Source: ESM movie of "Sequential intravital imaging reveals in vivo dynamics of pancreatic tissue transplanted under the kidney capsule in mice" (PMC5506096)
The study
The authors transplant adult islets or whole embryonic day 12.5 (E12.5) mouse pancreases under the kidney capsule of immunodeficient NSG mice, fix the kidney under the skin, fit an imaging window over it, and image the graft in the living animal for up to 2 weeks.

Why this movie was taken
It is a live view of an E12.5 MIP-EGFP/CAG-DsRed pancreas graft 7 days after transplantation. Green is EGFP driven by the mouse insulin promoter (insulin-expressing cells); red is DsRed driven by the ubiquitous CAG promoter (all donor tissue). The caption says blood vessels are also visualised in red; it does not say whether a dye was injected. Single panel, no printed clock or scale bar; frame interval and magnification are not stated. The paper's imaging is multiphoton, but this clip looks like a colour camera view through a round field, so the acquisition mode is unsure. Very bright areas are saturated.

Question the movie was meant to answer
One week after transplantation, how are the insulin-expressing cells arranged in the graft, and what can be seen of its blood vessels and their contents?

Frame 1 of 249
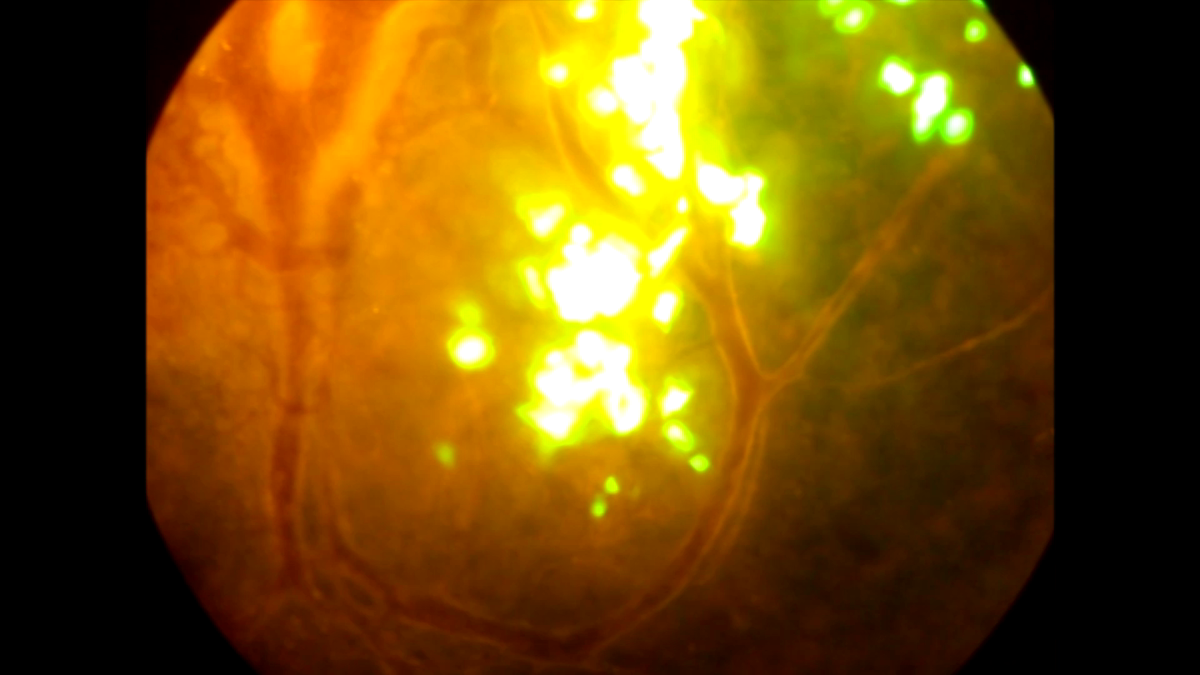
An embryonic pancreas is developing inside an adult host: the E12.5 rudiment sits under the kidney capsule and takes oxygen, nutrients and glucose signals from the host circulation. At E12.5 it normally holds few insulin cells; most beta cells arise over the following days from endocrine progenitors budding off the epithelium, then gather into islets as vessels grow around them. After seven days as a graft, it already contains many cells with an active insulin promoter. EGFP marks several dense, saturated clusters, plus smaller groups and spots that may be single cells at their edges, so endocrine tissue is grouped but not yet gathered into discrete, rounded islets. Many of these cells probably differentiated after transplantation, though one frame cannot show that.

A branching vascular tree runs beside and between the clusters, with large trunks, finer branches and some channels running in parallel, perhaps artery-vein pairs. The larger lumens are darker than their walls, which suggests haemoglobin absorbing light rather than a bright plasma dye; the walls may carry donor DsRed or autofluorescence, so host or donor origin stays open. The diffuse DsRed background fits surrounding donor tissue. The movie can now test whether blood actually moves through these vessels, which this still cannot show.

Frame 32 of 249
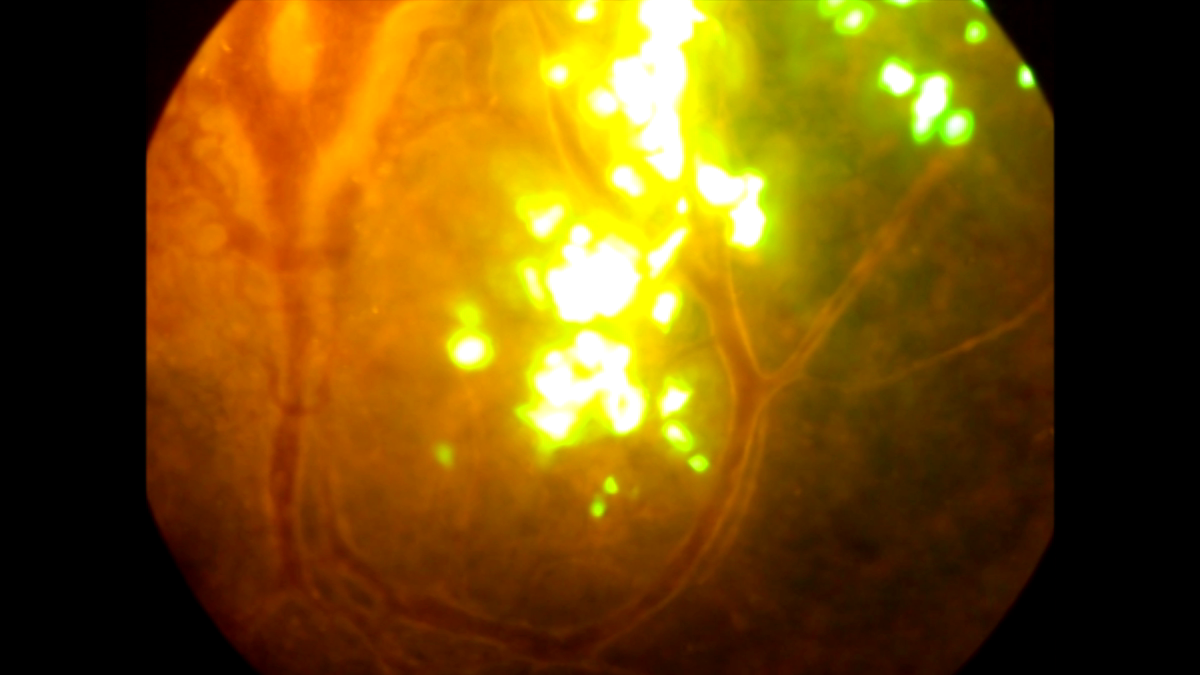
Blood is flowing through the graft: in the side branch that leaves the main fork, faint dark and light stretches travel outward, from the fork toward the outlying insulin-cell group, while the walls stay put. They advance steadily by about half the vessel's width per frame and can be followed over several frames, which a focus shift could not produce. The likely carriers are red cells: in narrow vessels they often travel in trains separated by plasma gaps, so absorption by haemoglobin varies along the lumen and the pattern moves with the blood. The contrast is very low, so the motion is easily missed in widely spaced frames.

The insulin cells hold their arrangement and the vessel trunks their calibre, as expected for a short live recording, since endocrine differentiation and clustering take hours to days. Twice, at about frames 16 and 32, cells and vessels jerk together and spring back, which looks like breathing.

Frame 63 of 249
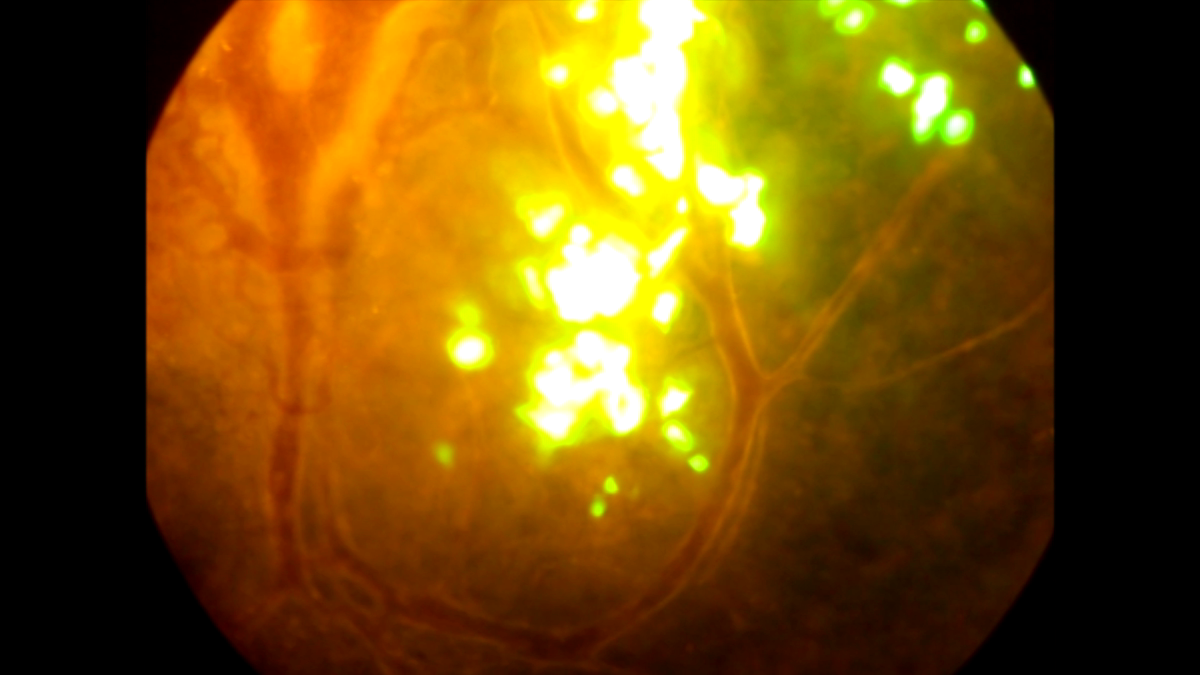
Blood keeps flowing outward along the side branch, from the fork toward the outlying insulin-cell group, again at about half a vessel width per frame. This branch therefore carries blood toward those cells rather than away from them, although the exchange vessels beyond it are not seen. Fainter streaks in the main trunk run toward the fork and cover most of the trunk's width in a single frame, faster than in the side branch. A vessel that divides in the direction of flow is a distributing vessel, so the trunk is probably on the arterial side of the graft's circulation.

The insulin-cell clusters and vessel calibres do not visibly change, so there is no sign of cell rearrangement or vasomotion. Steady EGFP says little about insulin release: the reporter marks promoter activity, and EGFP typically persists for many hours, so cells could secrete in response to blood glucose without changing brightness.

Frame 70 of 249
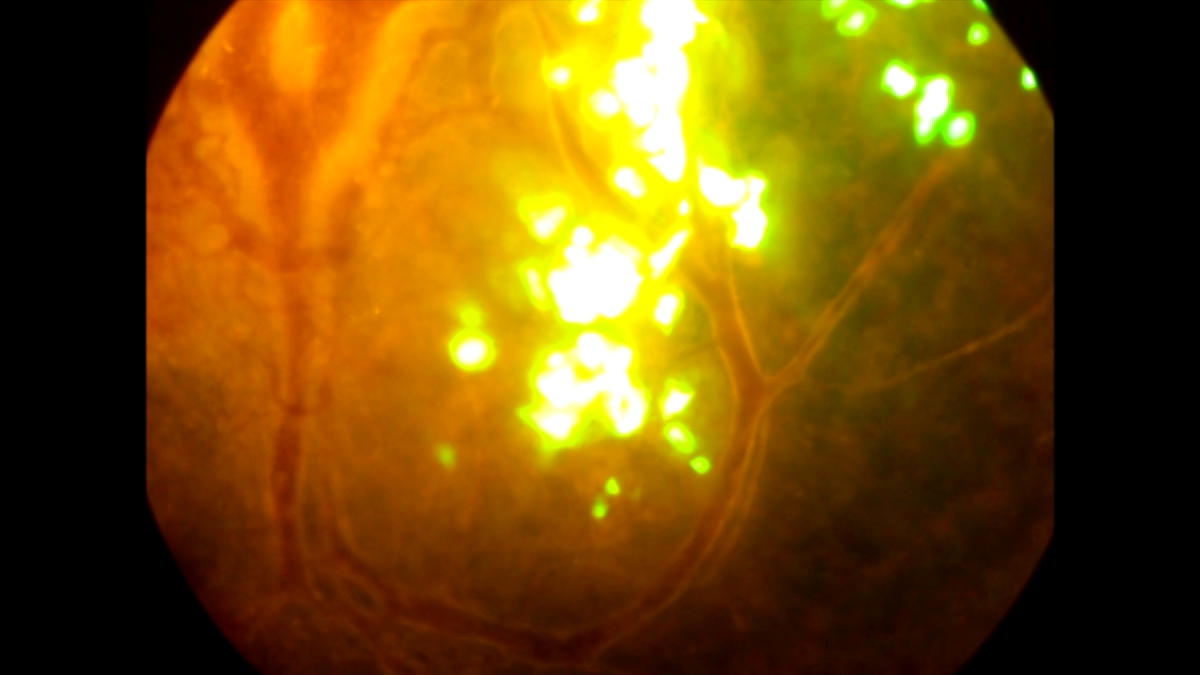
Red cells keep moving outward through the side branch, and over these few frames the pattern in its lumen can be matched from one frame to the next, shifted away from the fork between fixed walls. The step varies from pair to pair, partly because the streaks are so faint. By contrast, a small bright spot on the thinner neighbouring branch keeps its place along that vessel, so it is probably part of the wall or adjacent tissue rather than a passing cell. This local contrast ties the motion to the side branch's contents.

The EGFP cells and nearby vessels make one quick shared excursion at the start and then return. It follows the earlier jerks at the same spacing of about 16 frames, so breathing is the likely cause. Their relative positions hold, so this is not cell migration, and there is no visible change in vessel calibre or insulin-cell grouping.

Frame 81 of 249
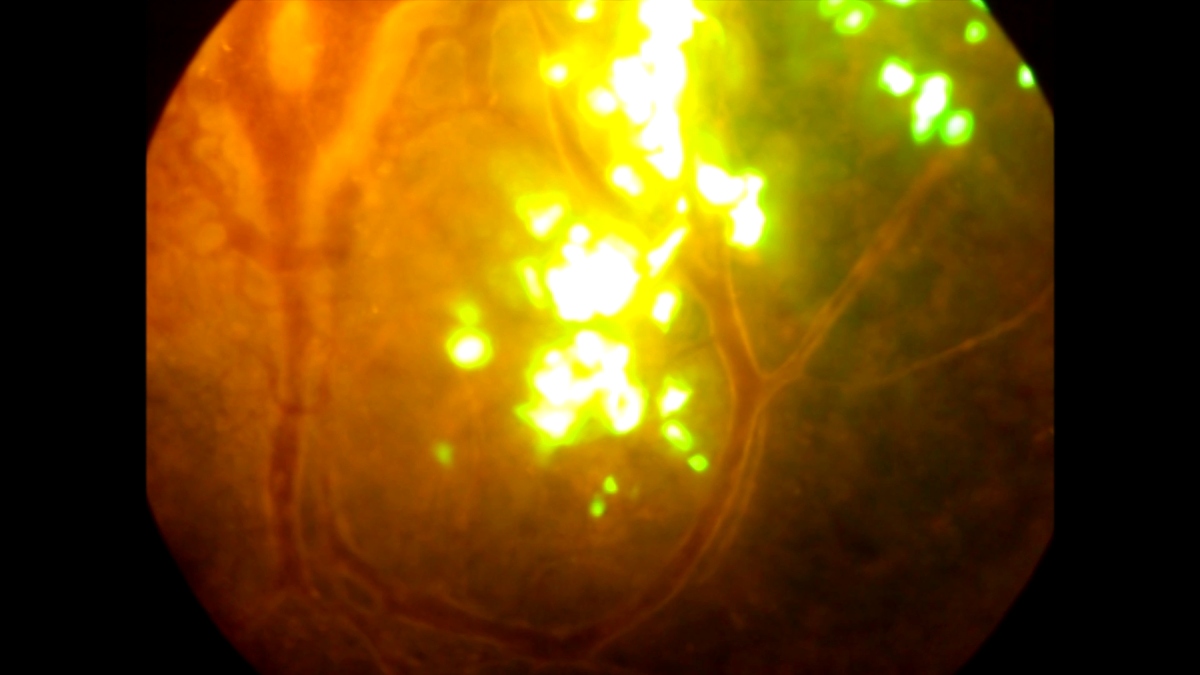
The graft keeps its insulin-cell groups and vessel calibres while blood continues outward along the side branch toward the outlying cells. The faint dark streaks move along its lumen without the walls widening or narrowing, at a speed much like before, so flow here is steady on this timescale. By the end, clusters and vessels have shifted slightly together, in step with the next of the regular breathing-like movements.

The branch can be followed almost to the outlying EGFP cells, then fades. It may dive out of focus or divide into capillaries too fine to see here. In normal islets, endocrine cells secrete VEGF-A, which maintains a dense, fenestrated capillary bed (PMC7695455). That could be happening in this graft, but blood flowing toward insulin cells does not show that they exchange glucose or insulin with it.

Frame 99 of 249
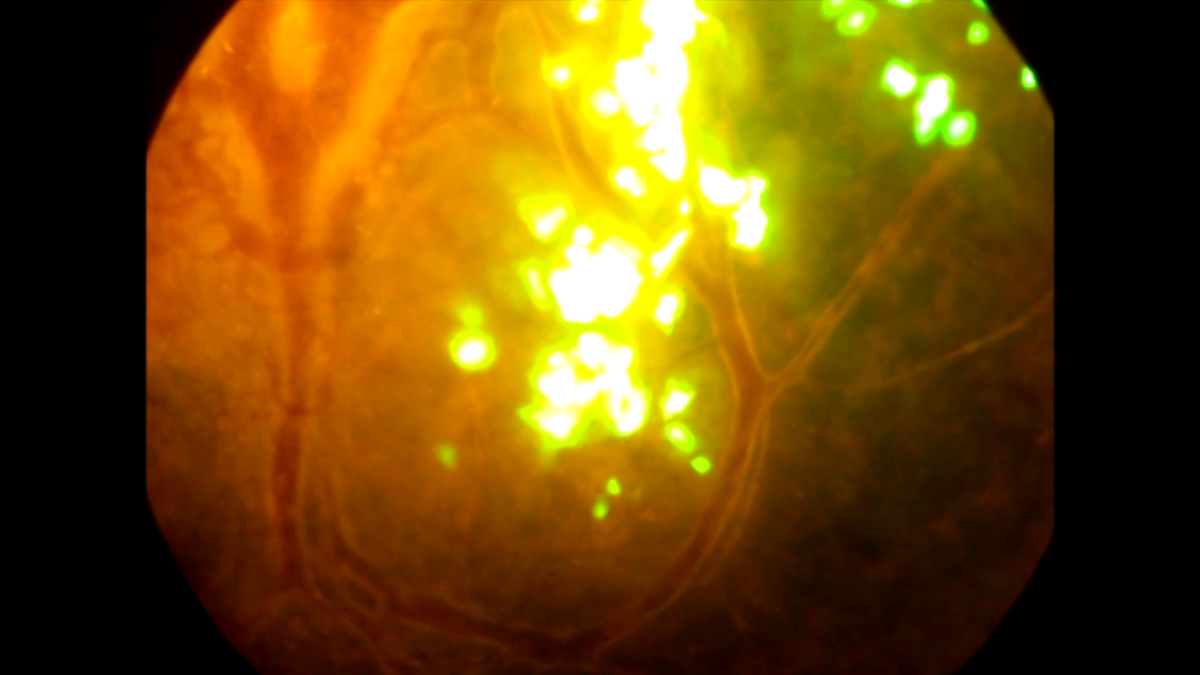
Two streams of blood meet beside the upper insulin cells. One leaves the main fork and runs up the trunk toward them; the other comes down the vessel along the edge of the upper cluster. They converge next to the elongated insulin-cell group and appear to leave together by a limb that heads in between the upper clusters, where EGFP glare hides it. Such an anastomosis would let the tissue beside these cells be supplied from two sources. The side branch still carries blood outward from the fork.

The insulin cells stay in the same groups and the vessels keep their calibre, so no migration, budding or vasomotion is detectable. Clusters and vessels jerk together at frames 81 and 97, continuing the 16-frame rhythm that fits breathing.

A faint, fine dark line also runs from near the trunk toward the central insulin cells. If it is a small blood-filled vessel, it could feed or drain capillaries within the cluster; no motion can be made out in it. Saturated EGFP hides any finer vessels there, so their apparent absence does not mean that the cells lack a capillary bed.

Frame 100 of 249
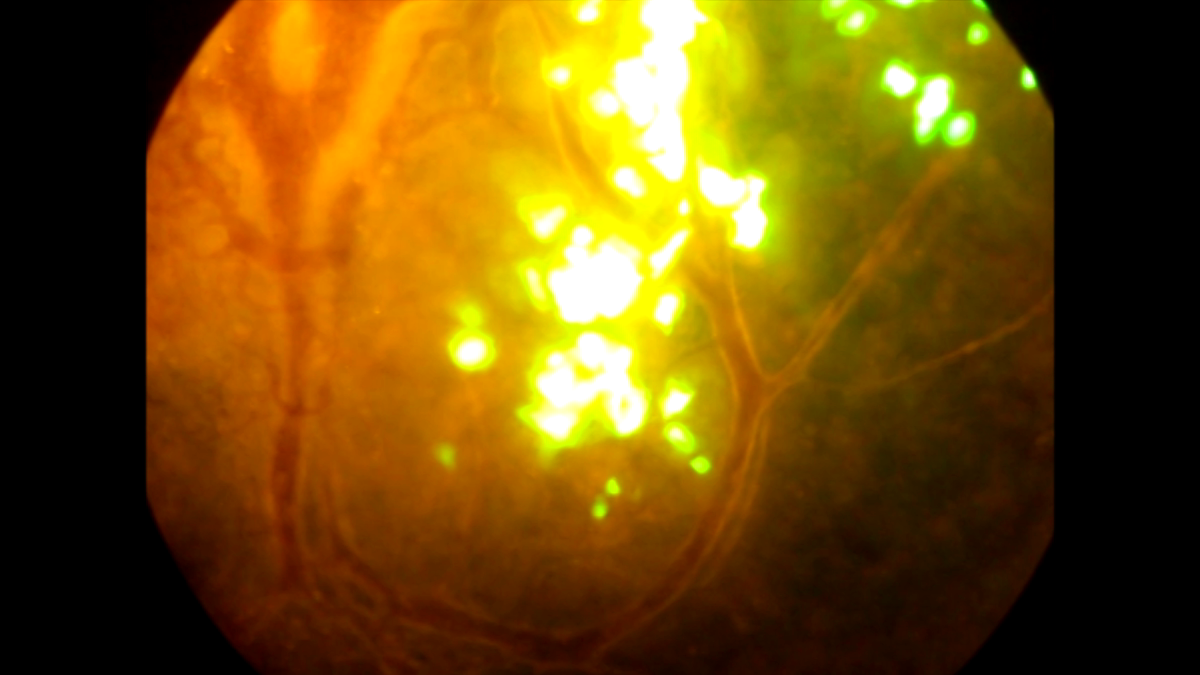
The insulin cells keep their grouping and the vessels their calibre over this single-frame step, as expected when differentiation and clustering take hours to days. Cells and vessels move together only slightly, just after a breathing-like jerk. Within the side branch the faint pattern steps outward again, which agrees with the flow already seen but is weak evidence alone.

The steady view does show how closely some insulin cells sit to vessels. A blood-darkened vessel runs along the edge of the upper cluster, and an elongated EGFP-positive group lies beside the place where its stream meets the one from the fork, perhaps shaped by the space between the vessels. In the lower cluster, EGFP cells surround a small dimmer core that persists in both frames. This could be a capillary, a duct remnant or a cell without insulin-promoter activity, such as an alpha cell. Nothing is seen moving inside it, and glare from the saturated cells blurs its edges, so I cannot tell which.

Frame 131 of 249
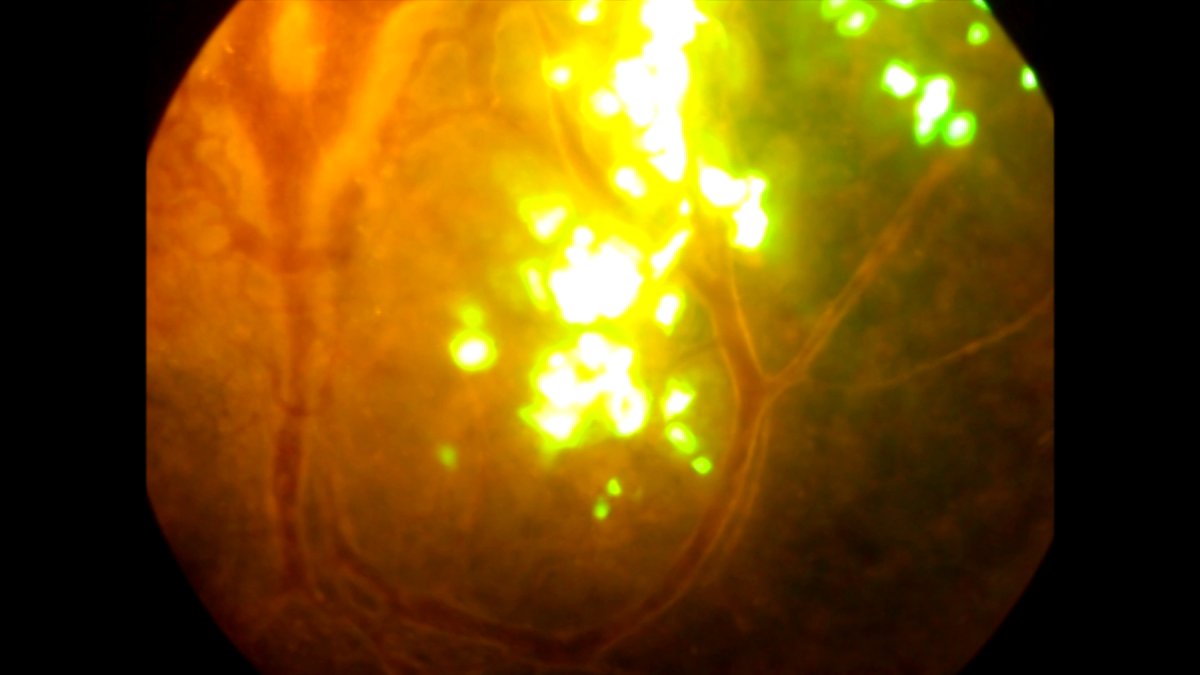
The second large vessel, on the far side of the clusters from the main fork, is carrying blood away from its tributaries. Faint streaks move down one of its broad head branches and along a fine side vessel, converge on the cross-shaped junction and continue down the stem toward the curved vessel. A vessel that gathers flow in this way is a collecting one, so it is probably venous, complementing the main trunk, which divides in the direction of flow. Its lumen looks evenly dark because many overlapping red cells nearly average out, and only a slight moving texture remains.

Lower down it comes close to the curved vessel that leads round to the main trunk, partly encircling the central insulin cells. Pale walls run between the two, and no flow direction can be made out in the curved vessel, so they may overlap or lie side by side as an artery-vein pair rather than join. The broad pale bands flanking the upper part look too wide to be vessel wall alone, and are possibly perivascular tissue.

The insulin cells keep their grouping and the vessels their calibre; the only displacement is the shared breathing-like movement.

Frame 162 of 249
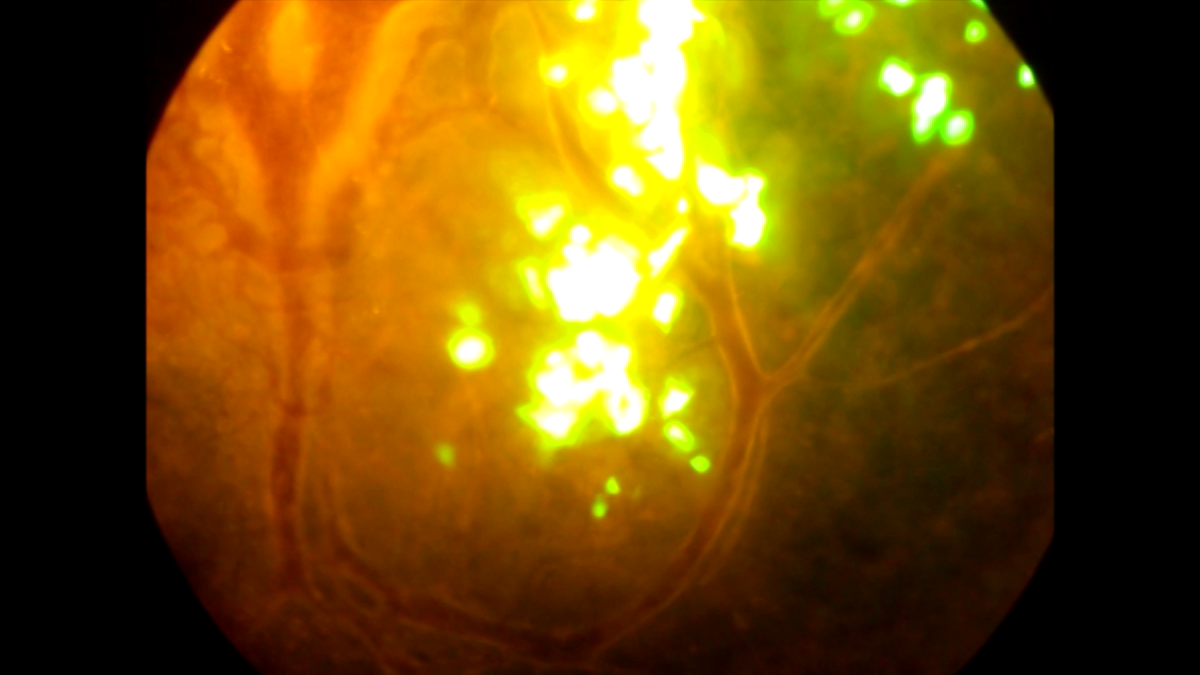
Blood keeps flowing outward along the side branch toward the outlying insulin cells. Short dark streaks travel from the fork past mid-branch while the walls keep the same spacing, and the main trunk feeding the fork shows faster, fainter streaks toward it. The EGFP groups keep their arrangement; cells and vessels share only the regular breathing-like movement, caught here at frame 162.

The thinner neighbouring branch behaves differently: it stays a pale line with fixed brighter spots and shows neither a dark lumen nor any travelling pattern. Streaks as strong as those in the side branch and moving at that speed would have been detectable. It could be a narrow vessel carrying mostly plasma, since red cells often distribute unevenly where vessels fork, or one with little flow, or red cells too faint or fast to resolve. It could also be a strand without a lumen, such as a nerve or connective-tissue fibre. Its apparent link to the fork favours a vessel, but its perfusion is not shown.

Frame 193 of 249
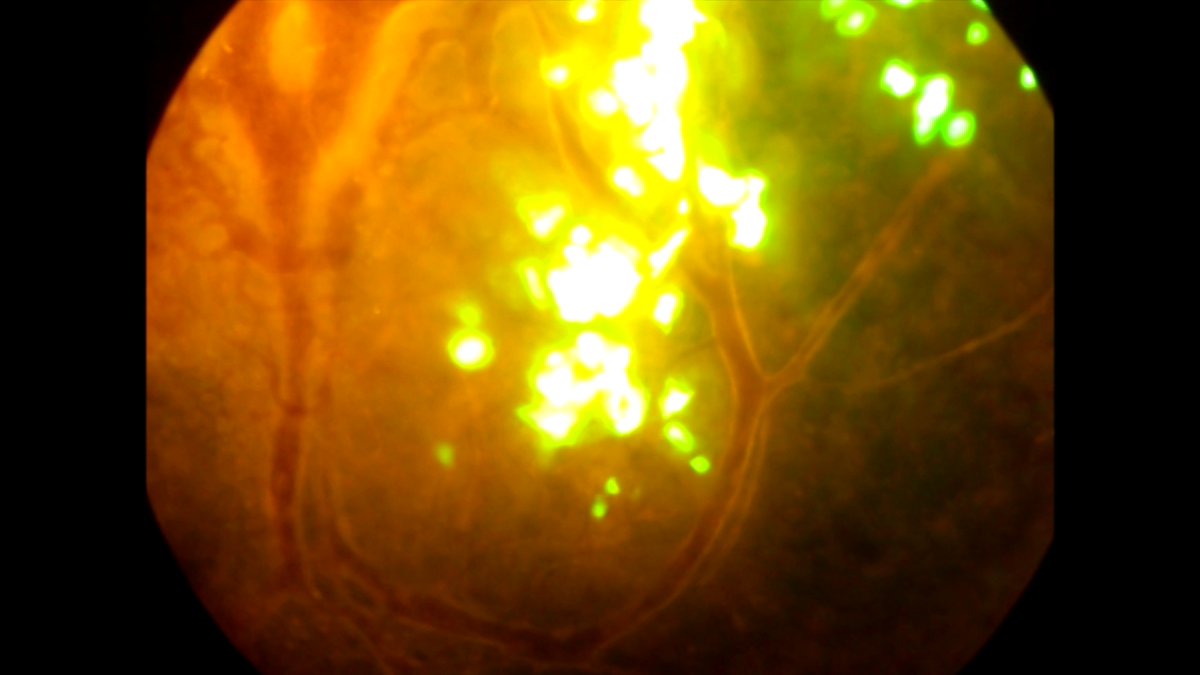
The graft remains in a steady state, with blood flowing outward in the side branch toward the outlying insulin cells and down the second large vessel away from its tributaries. The streaks in the side branch travel between walls that keep their spacing. The EGFP groups and the vessels share only a small rhythmic displacement, consistent with breathing.

Partway along the second vessel, a fine dark line crosses at a slight waist. It belongs to a slender vessel whose limbs curve in from both sides. Faint motion runs slowly toward the waist along a capillary loop on one side and away from it along the limb on the other, so the slender vessel probably passes over the large one, although a junction is not excluded. Beyond the waist the large lumen is darker, and its streaks move faster than upstream. More blood may have joined, or this stretch may simply lie in better focus. The waist does not tighten or relax, so it is probably fixed anatomy rather than active contraction of mural cells.

